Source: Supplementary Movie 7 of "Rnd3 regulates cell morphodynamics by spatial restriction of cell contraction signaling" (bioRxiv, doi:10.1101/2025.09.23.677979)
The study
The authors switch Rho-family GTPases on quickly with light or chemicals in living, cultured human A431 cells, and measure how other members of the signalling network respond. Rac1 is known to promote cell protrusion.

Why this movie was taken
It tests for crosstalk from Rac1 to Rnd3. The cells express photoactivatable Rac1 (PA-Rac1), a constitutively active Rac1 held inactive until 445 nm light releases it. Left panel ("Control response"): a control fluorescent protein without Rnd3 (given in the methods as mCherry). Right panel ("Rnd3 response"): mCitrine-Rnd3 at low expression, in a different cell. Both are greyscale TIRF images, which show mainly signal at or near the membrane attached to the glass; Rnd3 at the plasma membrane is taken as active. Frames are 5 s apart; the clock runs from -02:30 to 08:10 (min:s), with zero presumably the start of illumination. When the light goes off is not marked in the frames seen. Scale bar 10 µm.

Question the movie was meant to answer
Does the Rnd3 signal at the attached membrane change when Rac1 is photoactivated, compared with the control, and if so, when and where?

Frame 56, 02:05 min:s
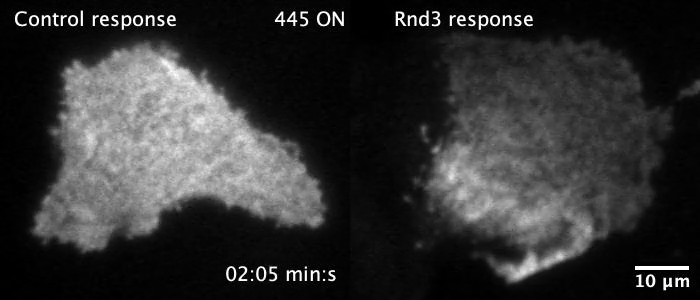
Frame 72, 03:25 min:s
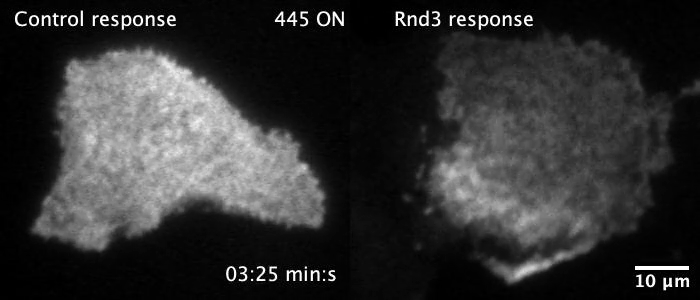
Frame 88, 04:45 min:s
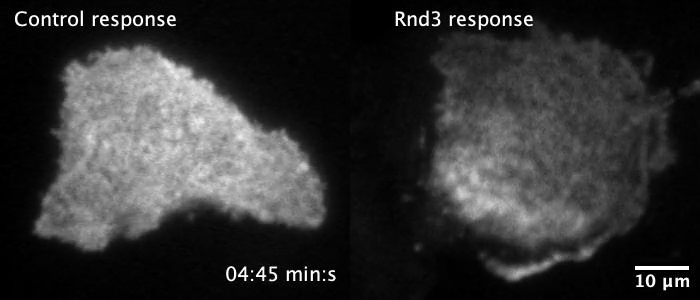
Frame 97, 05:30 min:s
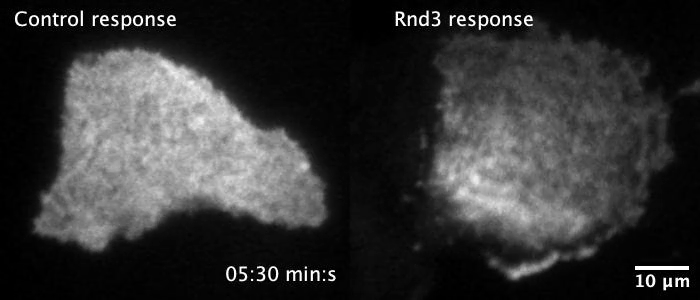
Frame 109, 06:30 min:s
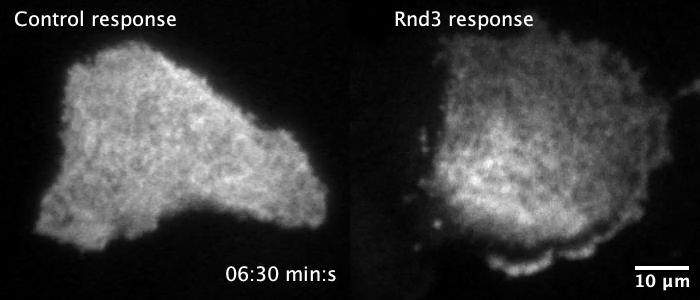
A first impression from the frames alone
The far sheet regains Rnd3 during illumination and ends above its starting level. Seen: the sheet loses only about 13%, regains most of this while the light is still on and the body is at its minimum, and ends about 17% above its pre-light level. The body only returns to its own baseline. Inference: Rnd3 released beneath the body might rebind in the sheet, or the sheet may adapt to sustained Rac1. Thickening or ruffling of the sheet could also add membrane to the TIRF field. Opposite trends within one cell are hard to explain by bleaching or a direct light effect.

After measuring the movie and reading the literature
Thin sheet partly regains Rnd3 during Rac1 light
In the one cell filmed this way, the thin outer sheet lost less membrane-bound Rnd3 than the body when Rac1 was switched on and regained about half of it before the light went off, but the sheet was already drifting before the light and one cell cannot tell a slow drift, changes in cell shape and true adaptation apart.

The paper has one PA-Rac1 movie with one Rnd3 cell, so every claim rests on n = 1. The test that would separate the explanations, a membrane or volume marker in the same cell, does not exist here, and my substitute, curve fitting, did not decide.

What is seen: Rnd3 is bright beneath the body and dim in a broad upper and right sheet. With light on until 4:05 the body centre falls to -51%, while the sheet boxes lose 6-23% by 60-90 s. Five of six then regain some signal in the light; two regain all of it. Summed over the upper and right sheet, about half the loss is regained. My whole-cell trace reproduces the published one.

What does not hold: the sheet does not end above its starting level. It was already falling at 12-21% per minute in five of six boxes, so the pre-light minute is a trough; the final sum equals that of the first 30 s, 817 against 824.

Cause is untested. The plainest account is a weaker, continuing Rac1 effect over a slow drift. In its favour, the drift predates the light, and four of six boxes bend sharply upward at light-off, so Rac1 was still holding Rnd3 down. Newly covered areas in two unstimulated cells refill with Rnd3 over ten minutes, giving a natural source of drift. Against it, the drift does not follow edge speed: the top sheet dimmed strongly beside a nearly still edge, and the upper-right edge advanced equally while signal fell and then rose. Partial adaptation is a real rival: given equal freedom, adapting curves fit most sheet boxes better if the drift is a straight line or parabola, and lose or tie if it is cubic. I withdraw an earlier, unequal comparison.

Shape changes are also open. The upper-right edge advances and ruffles, the control cell's rim brightens, and the two raw regains among 13 tiles of the chemical Rac1 movie vanish after correction by the control in that cell; one other tile does show a small corrected regain. Bands 5-8 um inside the edge also rise in two of three sectors, which speaks against edge advance alone. Transfer from body to sheet is unlikely, because the sheet keeps rising as the body refills.

The paper states that this inhibition does not appear limited by adaptation and gives only whole-area values. The same lab found PA-Rac1 and the Rho response it causes homogeneous across A431 cells, so a regional Rnd3 difference would be worth one marked experiment, no more.

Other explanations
1. Partial local adaptation to Rac1, about 22%. For: regain starts in the light; adapting fits win with linear or quadratic drift. Against: 4 of 6 boxes still jump at light-off (also expected of only partial adaptation); body centre is better fitted by a sustained response at all three trend degrees; no adaptation in the paper's mean (Fig 3f) and 1 of 13 corrected Movie 6 tiles. A transient Rho response to PA-Rac1, known in A431, could feed this, but the paper's ROCK inhibitor did not change Rnd3 inhibition.
2. Thickness, ruffles or edge advance as main cause, about 20%. For: loops and advance in the upper right, brightening control rim, Movie 6 raw regains (2 of 13) go with control rises of +56 to +65%. Against: bands 5-8 um inside the edge rise 7-16 points in the light in top and upper-right sectors, though only 2 in the right sector.
3. Rnd3 from beneath the body rebinding in the sheet, about 5%. Amounts allow it (body -519, sheet +54 units). Against: the body then regains 917 while the sheet also gains 166. Cytosol is unseen.
4. Bleaching, focus, scaling or direct 445 nm effect, about 3%. Opposite trends within frames; stable background; control centre within about 3%.

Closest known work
Nearest: source preprint (opened): same cell, whole-area only; slow recovery of Rnd3 in protrusions without light. PMC10724141 (opened, passages; same lab, A431): PA-Rac1 causes a transient Rho response that is homogeneous over the attachment area, with PA-Rac1 itself homogeneous; it compares GEF recruitment in peripheral and central areas, and warns that volume changes alter TIRF signals. No Rnd3. PMC3690454 (opened, passages): phosphorylation and 14-3-3 move Rnd3 from membrane to cytosol; no spatial kinetics. PMC8042924 (abstract only): continuous PA-Rac1 activation gives ruffles. Left as new: an unreplicated body/sheet difference of Rnd3 response in 1 cell. 7 searches found no regional Rnd3 response to Rac1.

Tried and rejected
First fit gave the sustained model 16 time-constant pairs and the adapting one a single shape; its apparent win is withdrawn after the fair fit. Response amplitudes for upper-right are unstable across trends (-0.19, +0.15, -0.03), so 'insensitive to Rac1' is withdrawn. Dimmest-quintile by pre-light brightness gives +5% in light, by END brightness -22%: selection-prone, not used. Edge-speed explanation tested and not supported in general; signal rise during edge retraction after light (-0.7 um/min in two sectors) is the only agreement. Four-minute spontaneous changes of low-ratio tiles in Movies 3/5 (median about +21%) carry regression to the mean. Conservation by counts cannot decide.

